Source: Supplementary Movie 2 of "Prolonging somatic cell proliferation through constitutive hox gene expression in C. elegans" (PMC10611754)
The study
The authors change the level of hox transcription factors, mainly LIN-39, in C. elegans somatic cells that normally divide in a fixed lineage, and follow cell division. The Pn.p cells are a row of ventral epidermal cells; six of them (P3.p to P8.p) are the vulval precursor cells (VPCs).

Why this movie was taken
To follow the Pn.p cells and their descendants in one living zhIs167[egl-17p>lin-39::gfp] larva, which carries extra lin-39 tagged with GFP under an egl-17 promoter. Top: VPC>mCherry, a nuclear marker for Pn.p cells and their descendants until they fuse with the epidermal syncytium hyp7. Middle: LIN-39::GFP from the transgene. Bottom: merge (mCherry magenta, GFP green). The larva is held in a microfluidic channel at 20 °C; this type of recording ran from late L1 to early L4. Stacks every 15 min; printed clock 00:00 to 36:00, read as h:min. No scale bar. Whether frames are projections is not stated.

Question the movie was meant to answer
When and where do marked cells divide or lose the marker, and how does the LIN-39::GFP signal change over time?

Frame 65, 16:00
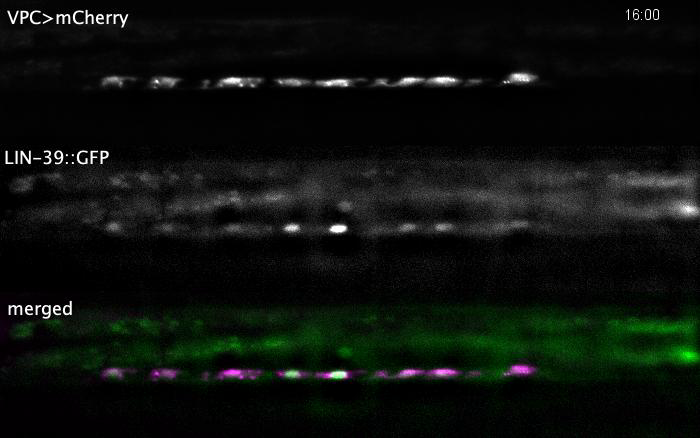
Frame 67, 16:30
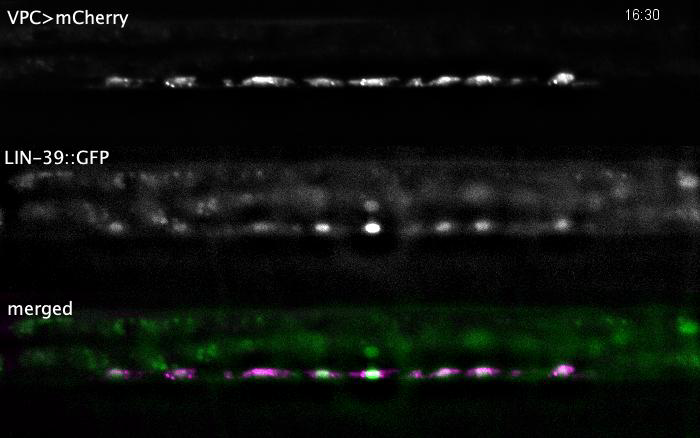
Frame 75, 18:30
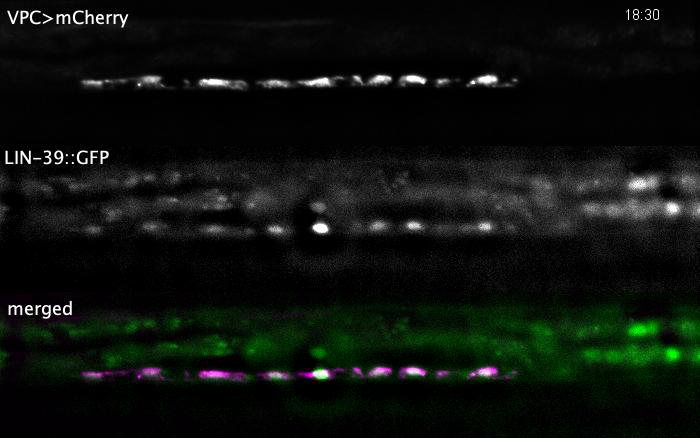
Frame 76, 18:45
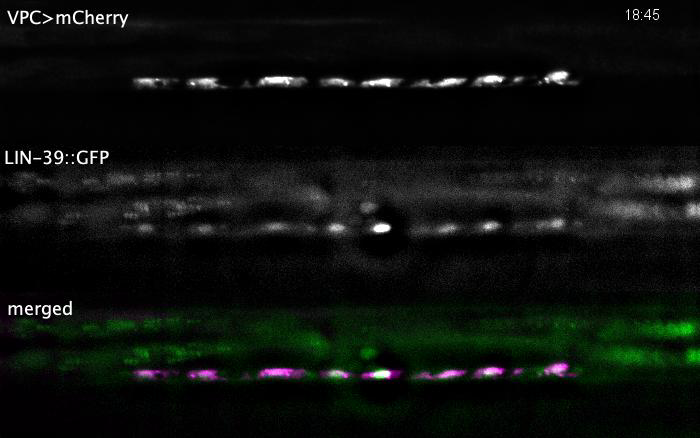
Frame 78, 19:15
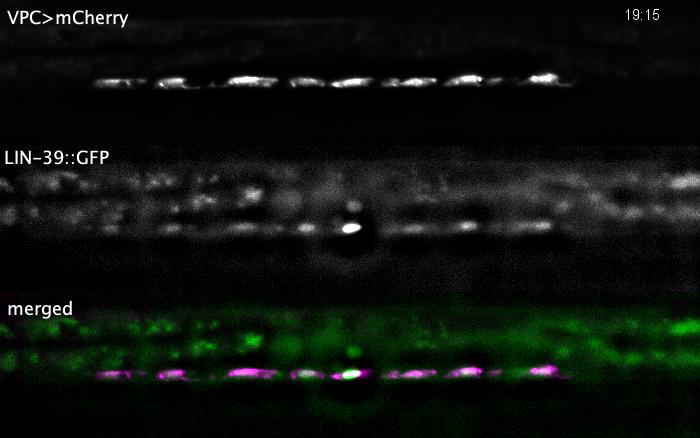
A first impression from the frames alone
The sixth cell's nucleus leaves its close partner and moves toward P6.p in the hours before division. Seen: at 15:15 to 16:30 the sixth nucleus lies about half as far from the seventh as from the fifth. The ratio rises to about 0.6 at 17:15 to 18:45 and 0.8 to 0.9 at 19:15 to 20:00, and the two gaps are about equal or reversed by 20:30. The fifth-to-seventh distance changes little, so posture, which scales neighbouring gaps together, does not explain it. The earlier notes put spacing changes down mostly to posture and missed this. A faint mCherry speck already lay on the side facing the fifth, and the marker later fills that stretch, so the nucleus may move within an already extended cell. By 20:30 the fourth and sixth flank the fifth at similar distances, and both become vulval. The shift overlaps the fall in the sixth cell's LIN-39::GFP. Established: in wild type, VPC positioning toward the anchor cell in response to LIN-3 has been described. Inference: one member of a close pair is recruited while its partner stays behind, so sisters (if they are sisters) separate in position before they separate in fate.

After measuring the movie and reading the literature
Vulval precursor nucleus shifts toward P6.p before dividing
In one worm larva, the nucleus of one vulval precursor cell slid toward the central cell P6.p in the hours before it divided, mostly within the space its cell already filled, and the authors' labels say its close neighbour was a different precursor and not its sister.

What cannot be tested comes first: the cause of the movement and the sisterhood of the two cells. The files hold no ablation, no junction marker, no depth, and no visible births.

The movement itself is real, in 1 of 8 tracked cells of one larva. The sixth nucleus's gap ratio (6-7 over 5-6) stayed near 0.47 from about 12:15 to 16:00, rose to about 0.8 by 19:15-20:15 and passed 1 after 20:30. A slower rise had begun before 10:00, so this is an acceleration. Its position between cells 5 and 7 went from 0.67 to 0.55 (rho -0.96), while cells 2 to 5 changed by 0.02 or less. Posture is a poor explanation.

Much of the shift lies within the cell's mCherry footprint: the nucleus starts about 10 px off the middle and ends on it, while the footprint shifts about 5 px. This does not generalise. Cell 7 stays off-centre until it divides, and cells 2 and 3 drift away from their middles.

The sister reading is contradicted by the authors' labels. Supplementary Fig. S3A shows this larva mirrored: spacing matches the reversed movie at r = 0.995 and the unreversed movie at -0.19. Cell 6 is then the single P5.p and cell 7 the single P4.p. The duplicated cells lie on the other side, as P7.p (4, 3) and P8.p (2, 1). The paper already shows one P7.p half becoming vulval while the other fades. The closeness and facing offset of 6 and 7 keep some doubt.

Approach toward P6.p is seen in 1 of 2 other movies. In Movie 1, without lin-39 overexpression, 4 of 4 flanking precursor nuclei move inward over about 2.5 h while P6.p and ventral-cord nuclei stay nearly still (by eye). Movie 3 shows no drift (noisy). Against a symmetrical convergence in Movie 2, cell 4 closes only from 49 to 45 px, and P4.p moves slightly outward. Cell 6's GFP falls weakly and late, and cell 4's falls more without a similar shift, so no link is supported.

The nearest paper I opened, the review PMC6316802, names VPC positioning relative to the anchor cell as the first sign of induction, citing Grimbert et al. 2016, which I could not open. The source paper labels this larva but mentions no repositioning in the passages read.

Verdict: observation confirmed; approach toward P6.p is of a known kind; sister separation is unlikely; cause untested.

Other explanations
1. Nuclear centring before mitosis, unrelated to the anchor cell: about 25%. For: cell 6 ends at its footprint's middle. Against: only 1 of 8 cells clearly centres. Cell 7 stays about 6-8 px off until it divides, and cells 2 and 3 drift off-centre (to about -4 and -8). In Movie 1, 4 of 4 flanking nuclei move inward, which is not random centring.
2. Sisters 6 and 7 separating before their fates do: about 12%. For: they are the closest pair (about 20-22 px at about 04:30) and start off-centre facing each other (+10, -8 to -12 px). Against: the authors label both as single P5.p and P4.p. Not testable from the movie: no births seen.
3. Posture, roll or local stretch: about 3%. The shift is steady over 5 h through posture jumps (frames 65, 75) and cells 2-5 change by 0.02 or less. Roll cannot be fully excluded without 3D positions.
4. Tracking error: can affect frames 83-86 only; the trend is clear by 78-82.
5. Driven by falling LIN-39::GFP: not supported.

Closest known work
PMC6316802 (opened) is the nearest paper that I opened. It states that the first detectable event of anchor-cell induction is positioning of the VPCs relative to the AC, with P6.p becoming centred, citing Grimbert et al. 2016 (Dev Biol 416:123-135). Same: precursor repositioning at induction. Left as new: only the observation, in one cell of one lin-39 overexpressing larva, that most of the shift is nuclear movement within a nearly fixed marker footprint.
Grimbert et al. 2016 is probably closest, but was not found in the open collection and was not read; it may already cover this.
PMC6118308 (opened): cites Grimbert 2016 on induction; no nuclear time course in the passages read.
PMC10611754 (source, opened): labels this larva, reports no movement.
PMC8783044, PMC519001: seen in searches only, not opened.

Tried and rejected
General pre-mitotic centring of all precursor nuclei: tested in 8 cells, clear in 1 only; cells 2 and 3 went the other way and cells 1 and 8 were too noisy. Births of cells 6 and 7: mCherry too dim before about frame 15, both already present when readable. Movie 3 tracking before frame 53 slipped identities and was not used. Movie 1 was read by eye, not tracked. Crops at the wrong height (part of 37) were repeated correctly. Ablation, lin-3 reduction, junction marker and 3D tests cannot be run on these files.

